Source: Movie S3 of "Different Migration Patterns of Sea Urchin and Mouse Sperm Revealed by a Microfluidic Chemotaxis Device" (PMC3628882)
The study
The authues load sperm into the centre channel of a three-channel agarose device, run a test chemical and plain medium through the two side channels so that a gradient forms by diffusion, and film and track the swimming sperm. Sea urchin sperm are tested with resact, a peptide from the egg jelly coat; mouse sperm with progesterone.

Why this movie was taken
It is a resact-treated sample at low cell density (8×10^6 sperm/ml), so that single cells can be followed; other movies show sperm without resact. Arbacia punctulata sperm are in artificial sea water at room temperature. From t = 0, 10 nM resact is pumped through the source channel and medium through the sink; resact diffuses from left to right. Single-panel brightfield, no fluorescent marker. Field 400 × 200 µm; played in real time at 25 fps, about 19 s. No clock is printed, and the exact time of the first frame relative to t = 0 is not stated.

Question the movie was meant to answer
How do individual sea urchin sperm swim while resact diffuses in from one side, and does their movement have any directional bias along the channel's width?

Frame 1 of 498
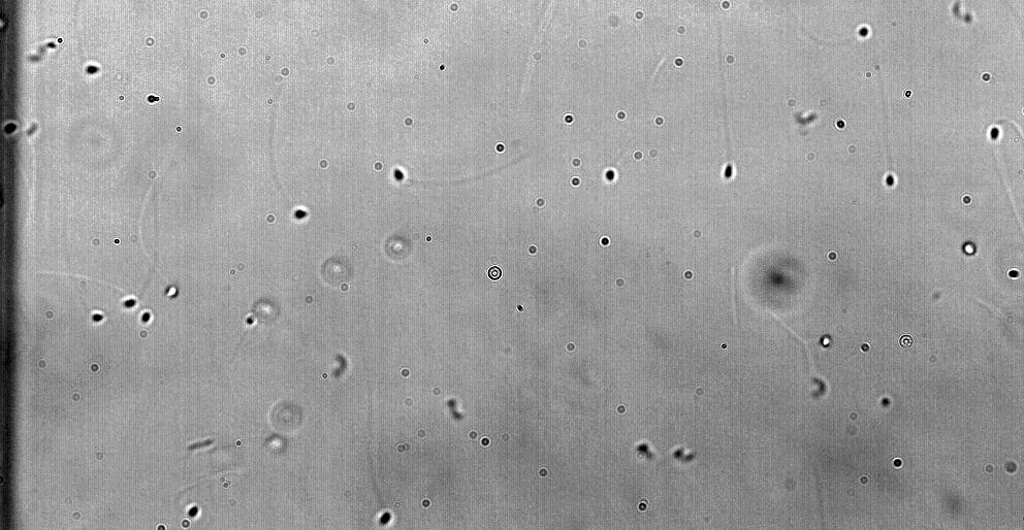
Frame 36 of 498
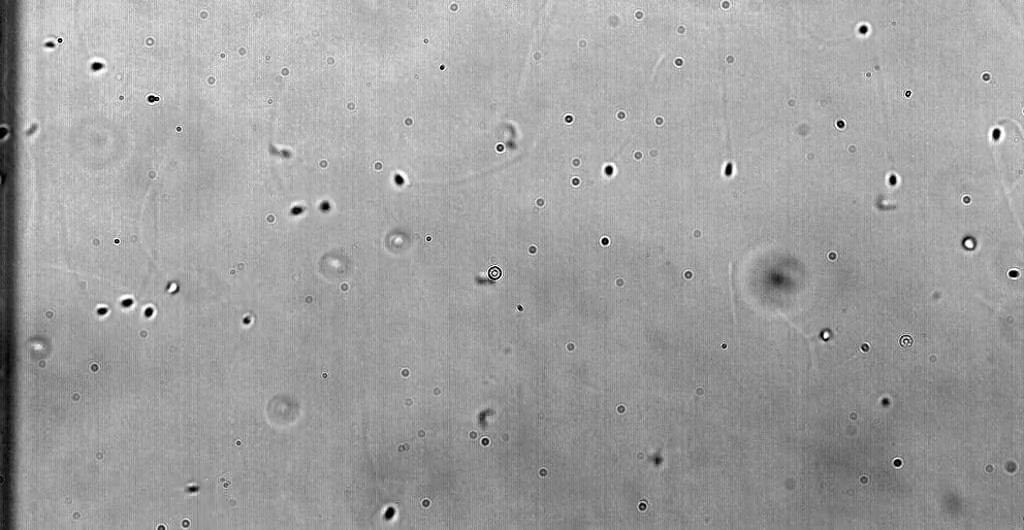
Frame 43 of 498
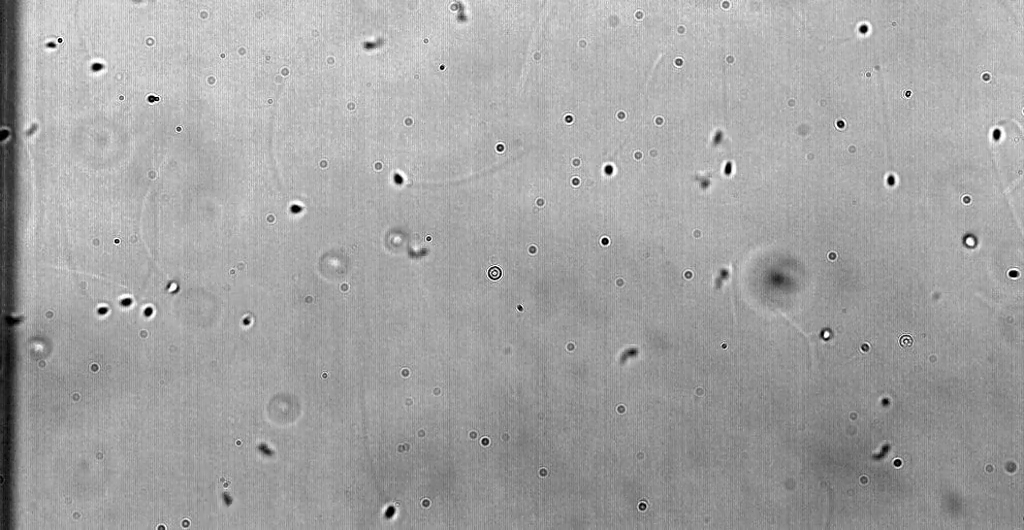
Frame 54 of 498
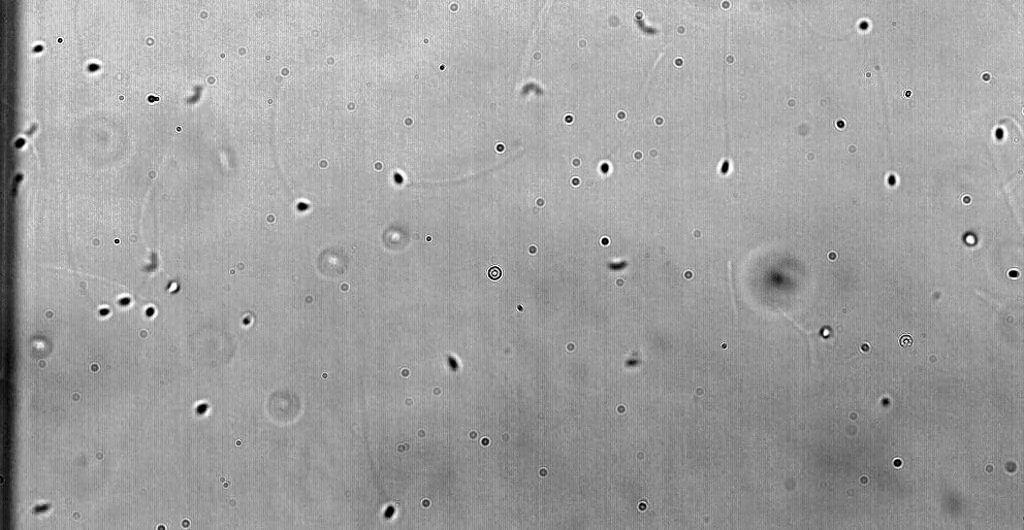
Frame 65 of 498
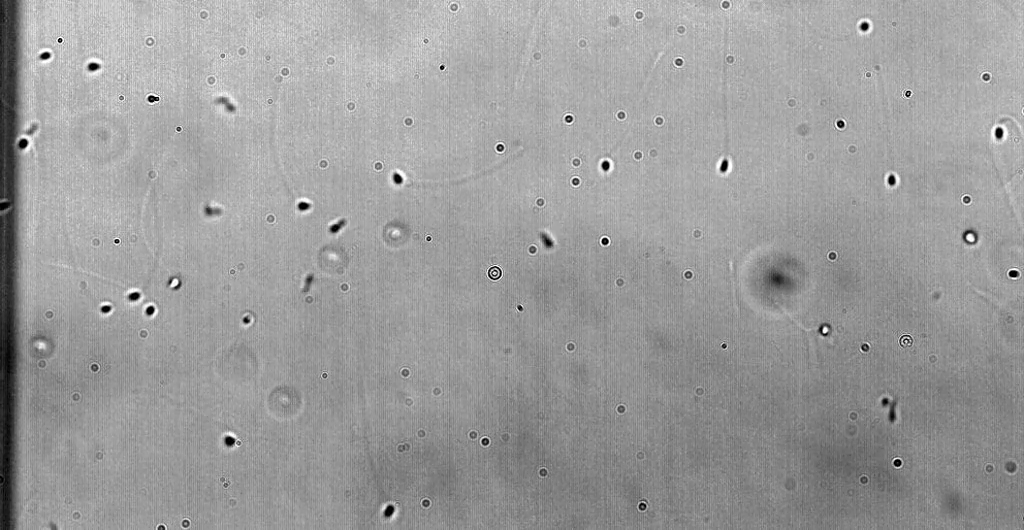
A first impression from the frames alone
Sourceward swimming is straighter than swimming away, yet the population does not drift toward resact. The summary tracking gives a median curvature of about 0.5° per µm sourceward against 0.7–0.8 away. Long straight stretches numbered 29 sourceward and 9 away, but 8 and 8 in the resact-free movie. Net drift was not different from zero. From established work, falling flagellar calcium up a gradient gives a more symmetric beat. My inference is that sperm may sense the gradient before it shows as transport, because walls send cells back or because turns are not phased to reorient cells. Path shape would then be a more sensitive readout than drift or accumulation.

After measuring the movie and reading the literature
Re-counted circling sperm inflate an apparent direction effect
Sea urchin sperm heading toward the attractant look straighter in this one movie, but about half of that difference comes from 30 of 90 path samples left by a few sperm that circle at the picture's edge and are counted again on each lap, and the rest cannot be told from chance.

The claim is that sperm swim straighter toward the resact source than away from it while the population does not drift, so that path shape reveals sensing before transport does. It needs replicate movies, a source swap, uniform resact and calcium imaging; none is available, so its meaning is untested here.

What is seen. Re-tracking one resact movie (201 tracks) reproduces the numbers: 0.56°/µm sourceward, 0.85 away, with no clear difference in the one resact-free movie. Long straight runs favour the source side, 18 to 7 by one definition. Sourceward paths are not straighter than paths along the channel, where no gradient is expected; the away heading is the odd one out.

Where much of it comes from. Thirty of 90 'away' samples are tight arcs recurring at the top and bottom edges of the picture. The top ones have radius near 41 µm, predicting a lap of 27.2 frames; recurrence is best fitted by 27.5. Fitted centres lie beyond the edge in 26 of 30 passes, so I infer that a few cells circle there and only the half lap running away from the source is filmed. I did not count those cells individually. Dropping the passes leaves 0.56 against 0.72, track-level p=0.27. The central band of the picture, chosen without regard to curvature or heading, gives 0.58 against 0.75, p=0.24; keeping three random passes gives p=0.11.

What speaks against this reading. A residual of 0.15-0.17°/µm keeps the same sign throughout, and one frame-level interval just excludes zero. Smaller samples also weaken the tests. The straight-run excess contains no circling passes; it fades to 6:5 in mid-channel by one definition but stays 6:2 by another. Six of nine tracks with both headings curve more away, though p=0.73. The within-track slope has the opposite sign to the claim, but the no-gradient axis also gives nonzero slopes, so that test is imperfect.

Drift in this clip is not different from zero, but the resact-free clip gives -15 µm/s on its own, so one clip is a poor gauge. The paper, pooling three experiments, reports net velocity up the gradient and straighter paths overall, not split by heading.

The nearest work, in the same species, already shows turning when heading down-gradient; response without net attraction is known in another urchin. About half of the curvature asymmetry is therefore best read as repeat counting. The remainder is undecided, more likely chance than sensing, and the early-sensing idea is not supported.

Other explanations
1. Real turn-and-run response, more turning when heading down-gradient (about 25%). For: residual sign; absent in S1; run excess; raw difference in all four time quarters (circlers included); 6 of 9 tracks holding both headings are more curved away. Against: those 9 pairs p=0.73; within-track slope of |k| on +x is -0.11 (-0.36 to 0.08), opposite in sign and excluding the roughly +0.15 expected; the injected-effect check moved the slope by the expected 0.15. But the no-gradient y axis also gave slopes whose intervals exclude zero, -0.19 in S3 and -0.10 in S1, so this test carries its own bias, and a response delay would blur it.
2. Side-wall or surface effects as a contributor (about 10-15%). For: runs fall to 6:5 in the middle 200 µm by one definition, though 6:2 by another. Against: median curvature difference survives a 50 µm margin.
3. Sensing shows in path shape before transport (first reader; under 5%). Neither readout is clear of chance at track level here, calcium was not imaged and the time of the first frame is unknown, so no order can be inferred.
4. S1 is a poor match for S3: curvature is 87% one-handed in S1 and 39% positive in S3, suggesting a different depth or surface (not tested). Its few straight runs cannot serve as a control for run counts.

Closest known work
Nearest: PMC4557273 (opened, passages). Same species, 3D resact gradients: gentle path bending up-gradient, vigorous turn when heading down. Same: heading-dependent turning. Differs: known stimulus, 3D tracking, and cells do navigate.
PMC7093112 (opened, passages): turn-and-run is necessary but not sufficient; S. purpuratus relocates without preference for the gradient, L. pictus turns when descending. Same: motor response without net attraction. Differs: other species, speract.
PMC3297605 (opened, passages): human sperm; correlated headings along a track give false positives. Same class of error; here it is repeat entry of cells at the picture edge.
PMC4365479, PMC8431315: listed by search only, not opened.
Left as new: nothing biological; only the caution about edge-cut circling cells in this clip.

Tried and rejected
First detector missed fast cells beside stuck ones; replaced by a local-median detector and checked by overlay on full-resolution frames, then run at half resolution. Image drift: none. Wall margins of 25 and 50 µm do not remove the raw difference. The raw difference is present near the source (50-200 µm, 0.52 v 0.78) and far from it (200-350 µm, 0.70 v 1.05), larger where modelled resact is least, but circlers are included there. Removing circlers was post hoc and my selection required rightward, curved passes, so it biases toward no effect; the central-band test is free of that choice. Not run: removal of all edge-circling tracks irrespective of heading, and cell-by-cell stitching. S5 density shows large redistribution but not single-cell curvature.

